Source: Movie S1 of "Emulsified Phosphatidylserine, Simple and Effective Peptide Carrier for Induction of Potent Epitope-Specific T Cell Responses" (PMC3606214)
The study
The authors couple antigens to carrier materials, including the phospholipid phosphatidylserine (PS), and test in mice and in isolated mouse spleen cells how the carrier affects antigen uptake, processing and T cell responses.

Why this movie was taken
It is the time course that goes with confocal imaging of antigen in CD11b+ or CD11c+ cells isolated from the spleens of C57BL/6 mice. In the related still images, cells were cultured for 60 min at 37°C with a green antigen: sfGFP, with or without PS, or DQ-OVA, which fluoresces only once degraded. The text cites the movie when discussing sfGFP, so green is most likely sfGFP. The stills show CD11b or CD11c in red and Hoechst-stained nuclei in blue; whether these are present here is not stated. The frames show one panel, cells in grey with small coloured signals. The exact cell type, PS coupling, frame interval, scale, the diagonal line and the other colours are not explained.

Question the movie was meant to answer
Where is the antigen signal in the cell, and does its distribution change over time?

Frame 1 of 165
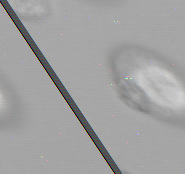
The cells are antigen-presenting cells from mouse spleen, selected for CD11b (mostly macrophages and other myeloid cells) or CD11c (mostly dendritic cells). Such cells normally engulf protein into endosomes, which acidify and fuse with lysosomes. Proteases there cut it into peptides, which are loaded on MHC molecules and shown to T cells. Phosphatidylserine, the "eat me" lipid of dying cells, can engage uptake receptors, so coupling it to antigen might alter entry or routing. The movie asks where the antigen, most likely sfGFP, sits and whether it moves. sfGFP shines while folded and dims in acid (pKa about 5.5, PMC6032295), so its signal reports location but can fade in a lysosome even before degradation.

At the start, the one complete cell is a round body with a smaller, dark, textured lobe at its side, probably rich in vesicles. It looks stretched only because the picture rows are sheared; the pale shape across the diagonal line is its own far edge, not a neighbour. The body's bright centre could be the nucleus or light focused by a rounded cell. The probable antigen is a tiny cluster where one end of the lobe meets the body, which would suit a peripheral endosome or a surface-bound particle. About 40 similar specks lie outside the cell, so some signal may be free antigen or detector noise.

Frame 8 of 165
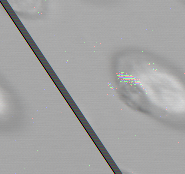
The cell's probable sfGFP signal is growing at a fixed site, as expected if antigen is collecting in one endosomal region rather than coating the whole surface. The tiny cluster broadens step by step, covering about seven times its starting area by frame 8, into a dense patch that caps one end of the textured lobe and sends a tail down the seam between the lobe and the round body. The cell's outline and lobe barely change, so this is not a change in cell shape. Vesicles may be delivering antigen there or fusing, but no single vesicle can be followed. The lobe's texture also sharpens slightly, so focus drift could add to the growth.

A smaller cluster just outside the dark margin beside the lobe also recurs and becomes denser, perhaps antigen held at the surface. Both persist while background specks appear at new places in every frame, so these two are not random noise. Some background specks are small clumps, probably antigen drifting in the medium. The interleaved colours are one signal displaced from row to row, so they show no second marker.

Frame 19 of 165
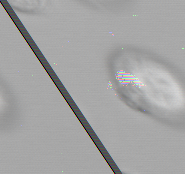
The cell still collects its probable sfGFP in one region, the end of the textured lobe where it meets the round body. The patch thickens and fills in without moving: it reaches about nine tenths of its later area by frame 13 and levels off by about frame 18. Its thin tail becomes a short, blunt tip along the seam beside the bright, possibly nuclear, centre. This would suit a cluster of endosomes gaining antigen or packing together. In other antigen-presenting cells, late endosomes and lysosomes often gather near the nucleus, where processing occurs, but no marker here identifies them.

The specks scattered through the medium fall to half or less over the same frames. A simple rise in detector sensitivity would have brightened both, so it does not explain the patch's growth. Free antigen leaving the medium would fit, but settling, bleaching or a shifting focal plane are not excluded.

The outside cluster also keeps growing, with brief specks along the margin, and no entry is visible. The neighbouring attached cell shows faint, brief projections beside its edge around frames 12 and 18.

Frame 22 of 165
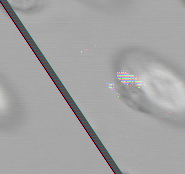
The cell keeps its probable sfGFP capping the end of the textured lobe, with no net spread through the cytoplasm and no further growth. By frame 22 the tip along the seam looks like a small lobe joined to the main patch by a slightly sparser neck. That would fit two neighbouring antigen-holding endosomes or a short chain of them, but the thinning is slight, and three frames cannot show fusion, splitting or inward transport.

The round body moves as a whole away from the lobe by about a twentieth of its diameter, carrying its dark rim and bright, possibly nuclear, centre with it. The lobe follows less and the antigen not at all. The body therefore seems to rock on a better-attached lobe rather than contract, although a change in tilt or focus could add to it.

The outside cluster strings out along the margin, then becomes compact again, with a few specks remaining beside the cell. It is persistent but fluctuating, perhaps antigen tethered to membrane; uptake is still not seen.

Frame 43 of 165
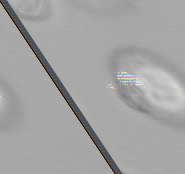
The cell is now holding its probable sfGFP rather than redistributing it: the patch stays over the end of the textured lobe, with its area level to within about a tenth. Specks extend from its inner tip along the seam with the round body around frames 29 to 33, then disappear, so they show no sustained inward transport. The neck noted at frame 22 fills and partly reopens, making it flicker within one cluster rather than evidence of separate endosomes. A stable group of antigen-holding endosomes would behave this way. Persistent signal suggests that much of the sfGFP is intact and not yet in strongly acidic lysosomes, but saturated display may hide gradual gain or loss.

The outside cluster again strings along the margin, most clearly at frames 36 and 41, and by frame 43 only the main cluster remains. The patch does not grow as the trail vanishes, so uptake is not demonstrated.

A rounded body is carried past the cell at frames 27 to 29, showing flow in the medium. The attached neighbour bulges and raises a pale, sheet-like projection at its edge at frames 25 to 28, probably membrane ruffling.

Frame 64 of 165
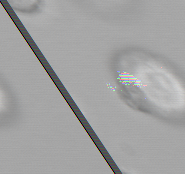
The cell keeps its probable sfGFP on the end of the textured lobe, with no net movement toward other parts of the cytoplasm. The patch shrinks slightly, by somewhat less than a tenth by frames 61 to 64. It could reflect focus or bleaching as easily as antigen loss. A stable endosomal cluster remains a good fit, though an immobile aggregate on the surface is not excluded.

Faint specks reappear along the outer margin at frames 47, 50 and 57, and briefly on the seam with the round body at frame 50. Because they return to similar places, they are probably dim antigen crossing the display threshold rather than antigen travelling along the margin. The outside cluster looks sparser by frame 64, with no matching gain inside.

An out-of-focus neighbour swings into view at frames 46 and 47 and is gone by frame 48, which suggests loose attachment. It shows the same dark rim and bright centre as the main cell. That pattern can therefore come from light focused by a rounded, out-of-focus cell, which weakens the nuclear reading of the bright centre. The attached neighbour draws back more gradually until about frame 62.

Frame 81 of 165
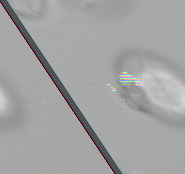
The cell still keeps its probable sfGFP in one fixed pocket, an arc curving over the end of the textured lobe and down its seam with the round body. The bend of the arc looks sparser at frame 73, but by frame 81 the signal is even along its length, so it gives little support to two separate endosomes, and no vesicle is seen splitting or moving inward. The slimming suspected at frame 64 does not progress.

The outside cluster thins and refills, ending compact, so its earlier sparseness was fluctuation rather than antigen loss or uptake. Specks along the margin and the seam remain transient.

The round body drifts away from the patch, with a jump at frame 70 and again by frames 78 to 81, in total about a twentieth of its diameter. Its rim and bright centre move together, while the lobe and patch barely move. The attached neighbour's edge does not follow these steps closely, so field-wide drift is an incomplete explanation. A round body rocking on an attached lobe, nudged by fluid movement, fits better.

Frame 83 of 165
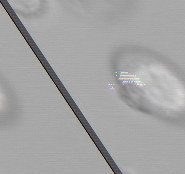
The round cell body rocks while its probable sfGFP stays put. Over two frames the body shifts about a twentieth of its diameter, moving outward on its free side and sliding toward the patch until its bright, possibly nuclear, centre lies against the arc's inner tip. Its rim and centre move together, whereas the textured lobe and the patch barely move. The speed and the reversal of the drift just before it favour fluid movement or passive rocking over active crawling. Antigen anchored in or near a well-attached lobe could stay behind as the rest of the cell rocks, but transmitted light and fluorescence may also respond differently to focus.

The antigen's closeness to the bright centre therefore partly reflects the body's movement, not inward transport. Likewise, the cell's blurred rim comes close to the "outside" cluster, so calling it outside depends on where that rim falls, and the closeness is not evidence of entry. The patch's area and outline hardly change, so separate endosomes remain only a possibility.

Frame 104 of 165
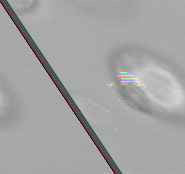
The cell keeps its probable sfGFP in the same pocket while the bright centre of its round body comes into clearer view. From frame 87, and most clearly by frames 97 to 104, that centre resolves from a blurred bright mass into a disc with a continuous rim. A nucleus could look like this, but so could a rounded cell seen slightly out of focus, and there is no nuclear stain to decide. Tilt, drift or focus is a likelier cause than nuclear remodelling.

The patch's inner tip tapers along the seam between lobe and body, recurring from frame 97 to 104. This could be antigen-holding endosomes lying in the cytoplasm between the lobe and a nucleus, but a similar extension vanished after frame 33, so it is not yet inward transport. The patch is continuous, with no lasting break, which argues against a two-endosome reading. The outside cluster again loosens and compacts without entering.

A faint rounded body appears nearby at frame 104, smaller than the main cell, perhaps a cell or fragment drifting near focus; its few specks do not establish antigen uptake.

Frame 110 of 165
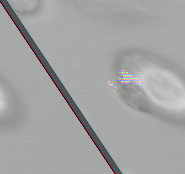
The cell keeps its probable sfGFP in place while a loose body is carried past it. The faint rounded body seen at frame 104 travels about half a cell diameter in one frame, is leaving view at frame 106 and is gone by frame 107. It carries several dozen specks at frame 105, clustered within its outline, so they are antigen on or in a drifting cell or fragment rather than random noise. Such fast transit suggests flow, which the main cell withstands, probably through adhesion. It also shows that a body in the medium can carry antigen without belonging to this cell.

From frame 107 to 110, the main cell's round body and its bright, possibly nuclear, centre shift away from the patch by about a sixteenth of the body's diameter, partly undoing the approach seen at frame 83. Passive rocking, drift or focus remains likelier than active crawling. With the patch staying behind, its contact with the bright centre looks even less like perinuclear transport. The patch's inner taper and the outside cluster's trail along the margin only fluctuate, with no visible uptake.

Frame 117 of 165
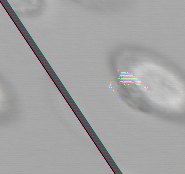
The cell keeps most of its probable sfGFP in the original pocket, but a small part now shows up farther along the seam between lobe and round body. The patch's inner taper lengthens by frame 116, and by frame 117 a tiny group of specks lies beyond its tip across a narrow gap. An antigen-holding vesicle leaving the cluster could do this, probably along microtubules. However, isolated specks already appeared along this border at frames 113 and 115, and earlier extensions vanished, so dim antigen crossing the display threshold is just as plausible. One frame of separation does not show transport.

The cell's round body, with its bright, possibly nuclear, centre, also swings back over the nearly fixed patch, reversing the shift at frame 110. The new specks therefore overlie the bright centre's edge partly because the body moved, and do not show nuclear entry. Such repeated reversal again suggests passive rocking or focus change. The outside cluster ends small and loose, with no visible uptake. The attached neighbour shows a thin, pale spike at its edge at frame 114, gone two frames later, which may be a brief membrane projection.

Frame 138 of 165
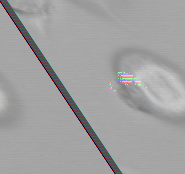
The cell still keeps most of its probable sfGFP in the original pocket, and the small group that seemed to separate at frame 117 does not travel on. By frame 121 it is nearly continuous with the patch's inner taper, by frame 127 it is gone, and only scattered specks dot the seam at frames 131 to 138. Their return to this same line makes dim antigen flickering around the display threshold likelier than a departing vesicle. The patch shrinks by roughly a tenth and the outside cluster also thins, with no gain elsewhere in the cell. Bleaching, focus, acidification or slow antigen loss could all cause such fading.

The attached neighbour becomes active. Faint wisps at its edge around frames 129 to 131 are followed from frame 134 by pale sheets rooted in its margin, which is itself distorted by frames 136 to 138. A membrane veil or ruffle would do this; in other cells such actin-driven sheets serve motility and macropinocytosis (PMC11507850), a route by which antigen can enter. A passing fragment is less likely, because the sheets stay attached to one cell. They carry no visible antigen.

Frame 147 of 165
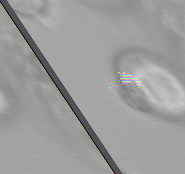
The attached neighbour withdraws its membrane projection and then begins another. The pale sheet swings along its margin at frame 139 and fades by frame 141, leaving a smooth, rounded outline through frames 141 to 144. By frames 146 and 147 new short projections emerge from the same cell edge. Return at one cell's margin suggests a repeating veil or ruffle rather than a passing fragment. It carries no visible antigen.

The main cell still keeps its probable sfGFP in the original pocket. Its round body jumps away from the lobe at frame 141 and swings back by frame 143, a range of about a sixteenth of its diameter, while the patch barely moves. This again fits rocking on an attached lobe. The bend of the patch fills and reopens, so it does not record endosomes fusing or separating. The outside cluster loosens and compacts without visible entry, leaving stable retention the best-supported reading.

A large, textured, out-of-focus mass enters beside the main cell at frame 146 and fills one flank of the field at frame 147, probably a clump of cells or debris carried by flow. It brings no clear antigen cluster.

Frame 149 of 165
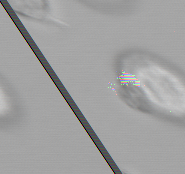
The attached neighbour extends a distinct projection while the main cell keeps its probable sfGFP in the same pocket. The short pale projections of frame 147 become one longer process by frame 148, which swings and sharpens by frame 149 into a straight taper continuous with the cell's lower border. It is rooted in the same margin that raised a sheet around frame 138. A membrane veil seen edge-on fits best, although flow may help to swing it and a snagged fragment is not excluded. It carries no antigen cluster.

The large textured mass beside the main cell at frame 147 moves on past it, showing only at the far corner at frame 148 and leaving view by frame 149. Its smooth passage in one direction supports an unattached clump of cells or debris carried by flow. The main cell is not swept along and its antigen patch does not shift, which again points to firm attachment.

Specks along the seam at frame 148 mostly disappear by frame 149, and the outside cluster strings along the margin again. Both match earlier flicker, with no visible transport or uptake.

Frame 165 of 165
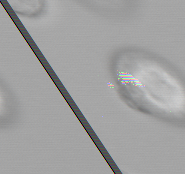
The cell ends the movie with its probable sfGFP still in the original pocket, showing no lasting spread through the cytoplasm. The patch's inner taper lengthens and shortens along the seam with the round body, and its bend thins and fills, so neither shows directed transport. The outside cluster loses its trail and ends compact, with no visible entry. The round body shifts toward the lobe again by about a twentieth of its diameter, while the patch stays fixed.

The attached neighbour's projection persists to about frame 152, is gone at frames 154 and 155, then forms again from frame 156, is long at frames 159 and 160 and disappears by frame 163. This is the third such episode since frame 134, each lasting about seven frames. Repeated extension and withdrawal from one margin suggests active membrane veils, though focus may contribute to how sharp they look.

Overall, the early thickening is the main change. After it, the patch loses about a fifth of its area between frame 43 and the end, and the outside cluster about half, which bleaching, focus, acidification or slow loss could explain. Stable endosomal retention fits best, though a surface aggregate remains possible. Antigen processing and any PS effect cannot be judged here.

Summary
Antigen-presenting cells from mouse spleen normally take protein into endosomes, which mature and fuse with lysosomes. Proteases cut it into peptides there for display on MHC. Phosphatidylserine might alter this route, but whether it was coupled to the antigen here is not stated.

In this movie, the main cell is a round body with a smaller, dark, textured lobe; its stretched look comes from sheared picture rows. It carries its probable sfGFP in one pocket, an arc over the end of the lobe where it meets the body. The signal grows from a tiny cluster at frame 1 to about nine tenths of its full area by frame 13 and levels off near frame 18. It then stays in place, losing about a fifth of its area between frames 43 and 165. A small cluster just outside the margin persists without visible entry and loses about half. The round body rocks by about a twentieth of its diameter, notably at frames 83, 110, 117 and 141–143, while the lobe moves less and the patch not at all. Loose bodies pass at frames 27–29, 104–106 and 146–148. An attached neighbour extends and withdraws pale membrane-like projections, most clearly at frames 134–140, 146–152 and 156–162. Stable endosomal retention fits best, though a surface aggregate remains possible. Elapsed time is unknown.

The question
The movie answers this partly. In the one cell with a clear patch, the antigen occupies a single off-centre region between the textured lobe and the round body; frames 43, 83, 138 and 165 show this best. Its distribution changes mainly by thickening between frames 1 and 18, then fades slowly without spreading. Background specks thin out, from about 50 to a few per frame by frame 43, as the patch grows, so a simple rise in detector sensitivity does not explain the growth. Focus still could contribute, because the lobe sharpens slightly at first. Extensions along the seam at frames 29–33 and 117 do not persist, so they do not show transport. The late fading cannot be assigned: bleaching, focus and antigen loss are possible, and sfGFP dims below about pH 5.5 (PMC6032295), so acidification is too. Without membrane, endosome or nuclear markers, the movie cannot prove that the antigen is internal or name its compartment. The body's bright centre may be a nucleus, but an out-of-focus neighbour at frames 46–47 shows the same pattern.

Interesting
1. The patch stays fixed while the round body rocks (frames 83, 110, 117, 141–143). Its position does not follow the body's steps, and the lobe follows them only partly. Antigen-holding endosomes may be anchored in a well-attached lobe, or the antigen may be stuck to the surface beneath it. Confidence is high that the patch does not follow and low about why. Z-stacks with LAMP1 and microtubule markers, with and without nocodazole, would test anchoring.

2. A small cluster beside the margin persists from about frame 8 to frame 165 without visible entry. Antigen may be tethered to membrane, perhaps awaiting uptake. Confidence is high that it persists and low that it is tethered. A membrane dye plus an extracellular sfGFP quencher or anti-GFP antibody would separate surface from internal antigen.

3. The attached neighbour repeatedly raises projections, yet the visible part of it never shows a lasting antigen patch. In other cells, membrane ruffles drive macropinocytosis (PMC11507850), so visible ruffling and antigen retention may be uncoupled here, perhaps through differences in subset, maturation or viability. Confidence is moderate that these are membrane veils and low about uptake, because the cell is cropped. Live actin imaging with subset markers, viability dye and sfGFP, plus 4°C controls, would test this.

